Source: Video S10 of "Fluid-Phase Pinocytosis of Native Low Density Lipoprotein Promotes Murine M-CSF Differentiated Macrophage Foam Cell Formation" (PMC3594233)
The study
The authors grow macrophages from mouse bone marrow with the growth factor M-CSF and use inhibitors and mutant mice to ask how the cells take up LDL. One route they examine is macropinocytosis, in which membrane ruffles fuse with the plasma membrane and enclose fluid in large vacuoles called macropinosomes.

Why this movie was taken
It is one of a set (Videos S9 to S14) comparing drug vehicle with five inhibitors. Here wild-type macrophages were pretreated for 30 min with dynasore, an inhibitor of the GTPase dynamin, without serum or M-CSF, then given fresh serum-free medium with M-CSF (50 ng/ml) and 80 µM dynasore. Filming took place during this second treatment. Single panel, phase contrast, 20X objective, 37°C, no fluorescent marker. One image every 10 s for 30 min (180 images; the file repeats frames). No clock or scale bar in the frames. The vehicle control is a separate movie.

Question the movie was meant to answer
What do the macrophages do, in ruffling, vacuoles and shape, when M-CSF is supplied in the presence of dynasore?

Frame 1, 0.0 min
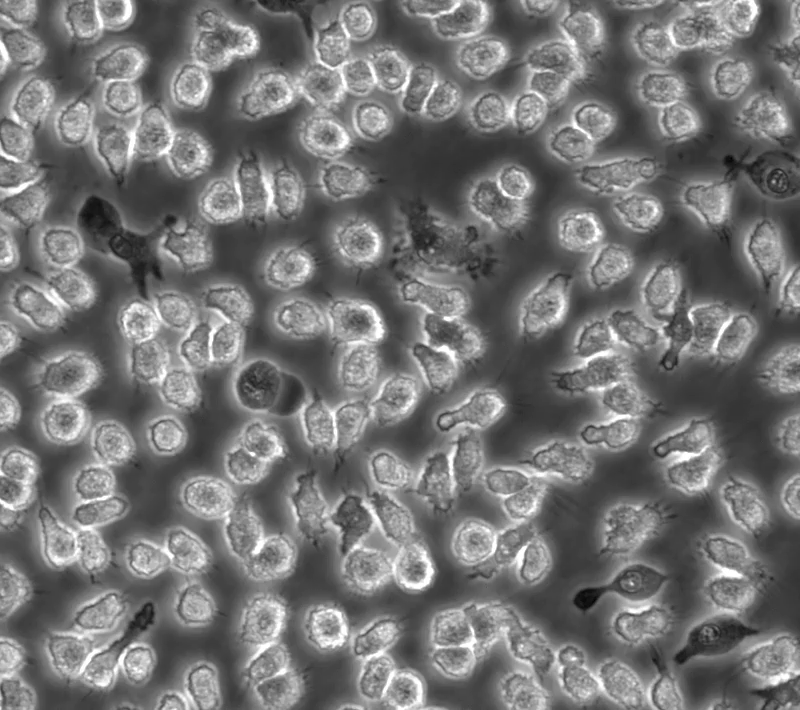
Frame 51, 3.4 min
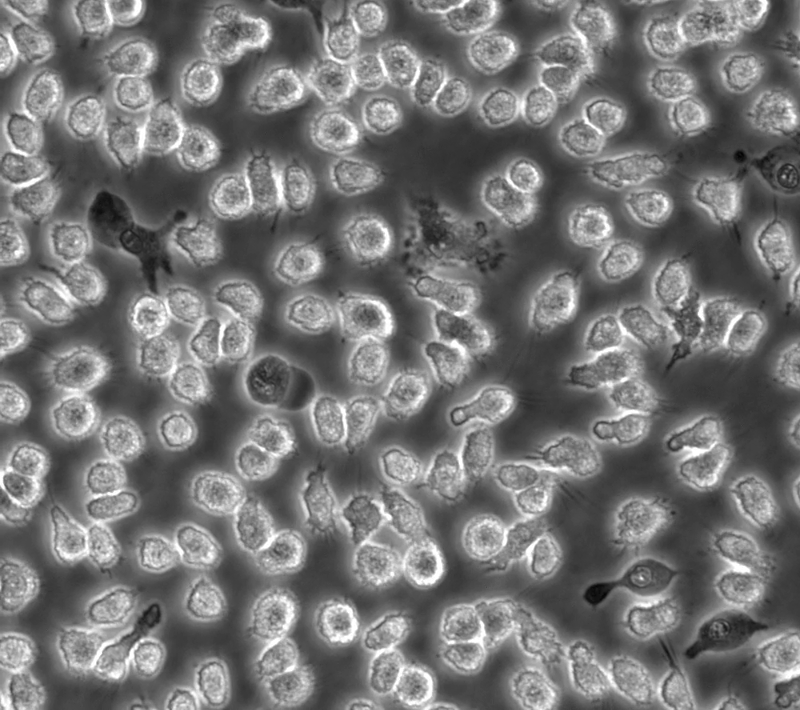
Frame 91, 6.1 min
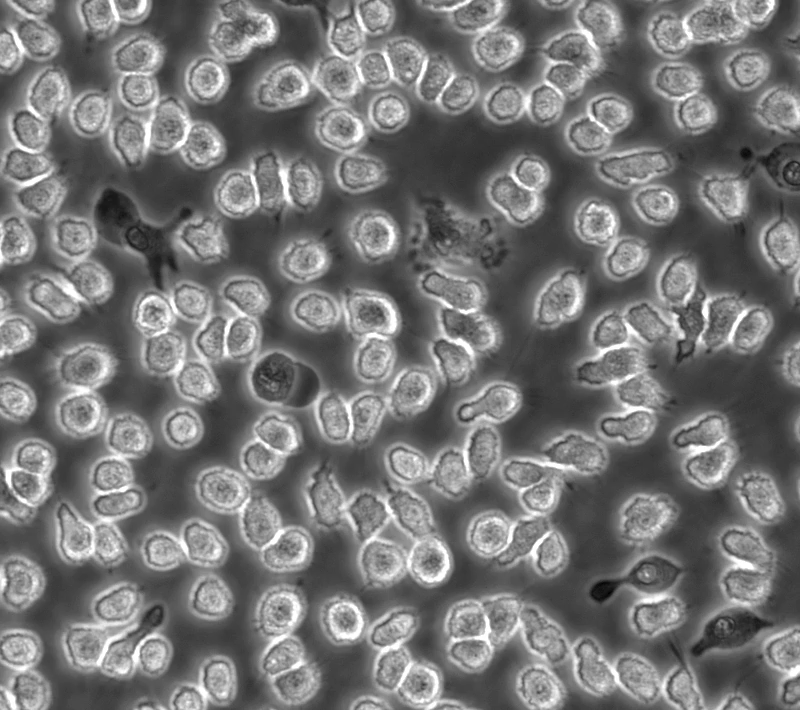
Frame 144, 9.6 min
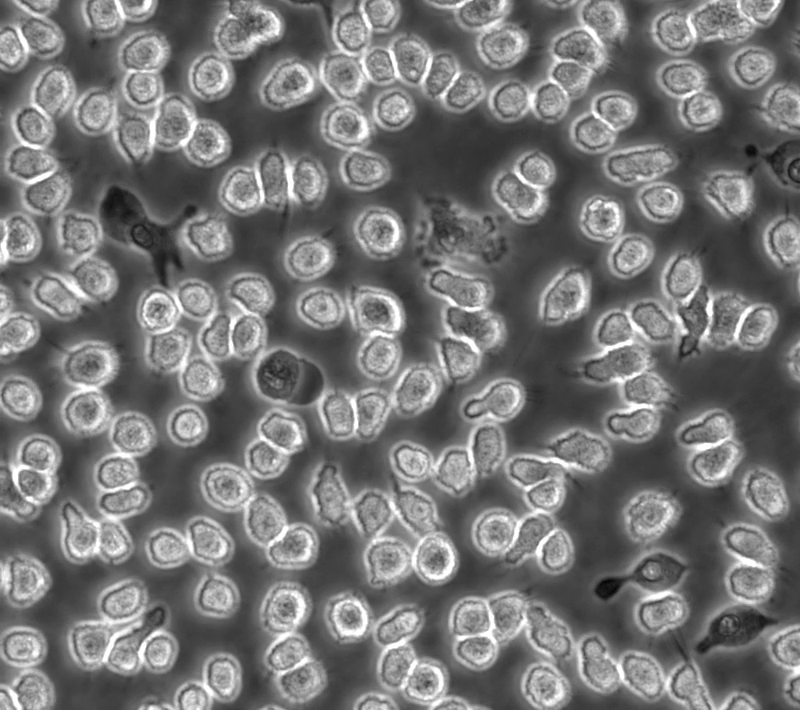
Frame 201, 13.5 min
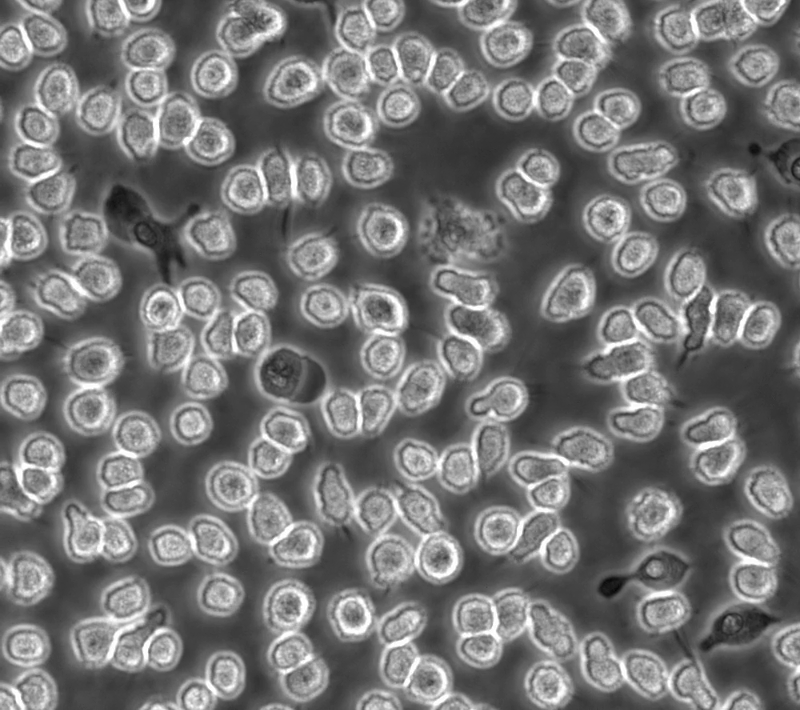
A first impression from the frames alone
Serrated cells become smooth ovals with a continuous granule-poor rim, without clearly shrinking. Seen: cells with spiky, granular margins at 0 min gain a smooth outline and a pale ring between margin and granular centre, largely by about 10-17 min, in place and without ruffles. If the spikes had simply been withdrawn, the cells should lose footprint, but they do not obviously do so. Inference: M-CSF may still drive a uniform, flat cortical or lamellar actin response that fails to break into ruffles, or a tense cortex may be excluding organelles. Either would place the block at ruffle organisation rather than at receptor signalling. Focus change or a thicker cell edge could mimic part of the rim.

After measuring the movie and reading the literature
Drugged macrophages round up; rim is probably optical
In a dynamin-blocking drug, most measured mouse macrophages lose their spiky outline and become smoother over about 15 minutes, and the pale ring around them is best read as the bright phase-contrast halo of a rounded, possibly drifting-out-of-focus cell, not as a new zone inside the cell.

Two tests that would settle this cannot be run: there is no z-stack or locked focus, and no movie of dynasore without M-CSF. What follows separates what is seen from what is inferred.

Macrophages here are compact from the first frame, unlike the elongated or spread cells in five other movies. Over about 10-17 min most lose spikes and serrations: outer roughness falls in 76 of 102 tracked cells, and does not in 26. Knobs of dumbbell cells merge into the body and a spiky spread cell pulls into a disc, so the change is not merely blur. Strict contour control kept only five cells, which became rounder (p=0.06).

The rim exists in the image, but not where the first reader put it. The pale ring lies outside the dark line marking the cell edge (12 and random gallery): it is phase-contrast halo. At least six cells in that gallery have it at frame 1. Later it widens: spacing from bright fringe to dark contour grows in 84 of 101 cells, by a median 1.34 to 1.78 µm, small next to the resolution of a 0.3 NA objective (about 1.1 µm, calculated). The ring-bearing share of edge hardly changes. Rounded cells under wortmannin and NSC23766 also show concentric edges, though they are brighter, so the match is one of kind.

Focus probably contributes. The field slides about 32 px along a settling curve, against at most about 7 px in other movies, and detail declines late. Fringe spacing and roughness both follow that curve (r=0.94 and -0.94), though any two steadily changing quantities would correlate. Against focus as sole cause, dark bodies show no common loss of sharpness and numerical defocus did not reproduce the crisp ring.

The footprint argument fails. No net loss is measured (43 of 102 shrink), but the outline includes halo, and spikes carry little area. A rounding cell can keep its outline while gaining height, which I infer but cannot measure.

So nothing supports an M-CSF-driven actin zone, and the block cannot be placed at ruffle organisation or receptor signalling. Whether rounding reflects dynamin, another target or toxicity is untested; peptide-treated cells stay spread (one movie).

The paper reports inhibited macropinocytosis only; Figure 7B resembles the movie's start. Lost ruffling and altered shape under dynasore, even without dynamin, are reviewed in PMC4396812. I put the optical reading of the rim at about 90%, and rounding plus halo at about 75%.

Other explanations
1. Focus drift alone makes the rim and blurs fine spikes: about 15%. For: a check drift and detail, a check r=0.94. Against: knob absorption, mixed fixed references, a check.
2. M-CSF drives a uniform flat cortical or lamellar actin zone that fails to become ruffles (first reader): about 3%. For: no clear net area loss. Against: pale ring outside the dark line, often there at frame 1; no advancing front seen; no actin marker and no dynasore-without-M-CSF control.
3. Tense cortex excluding organelles: about 7%. For: cells round, granules look central late, bright inner band in some. Against: a thick rounded edge looks the same; organelles unmarked.
4. For the rounding itself, M-CSF withdrawal in the pretreatment alone: unlikely. Cells in S4 (no M-CSF) and in S6, S9, S12, S16 after M-CSF-free pretreatment stay elongated or spread.
5. Swelling or early death: not excluded; a few cells are dark or swollen from frame 1. No viability marker.

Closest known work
Nearest opened: PMC4396812 (passages read), review: dynasore/Dyngo-4a prevent ruffling, destabilise F-actin and change the shape even of dynamin triple-knockout cells. Same: no ruffles, altered shape. Differs: not M-CSF macrophages, no time course. Left as new: only the roughly 15 min course of smoothing in these macrophages.
PMC2808331 (passages read): dynasore-treated peritoneal macrophages still extend membrane around attached parasites. Differs: stimulus and electron microscopy; argues that protrusion is not all lost.
PMC4138991 (opened, no match to my words).
PMC3242776 (abstract only): dynasore alters LDL and cholesterol handling in human macrophages.
PMC6988830 (abstract only): halo and shade-off are known optical artefacts of phase contrast.

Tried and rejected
First contour tracker jumped between cell edge and outer halo; values discarded. Mean-profile ring width on 21 paired cells moved the other way (5.0 to 4.1 µm, p=0.12) because the dark minimum was ill-defined at frame 1; replaced by per-ray spacing. Ring half-times were obtained for 14 of 102 cells only (median 10.5 min, 10-90% range 6.6-18.7): too few to test synchrony. Strict contour control kept 5 of 162 seeds. Component tracking kept 1-3 cells because cells touch. Numerical refocusing inconclusive. Dark-body edge sharpness gave mixed trends.

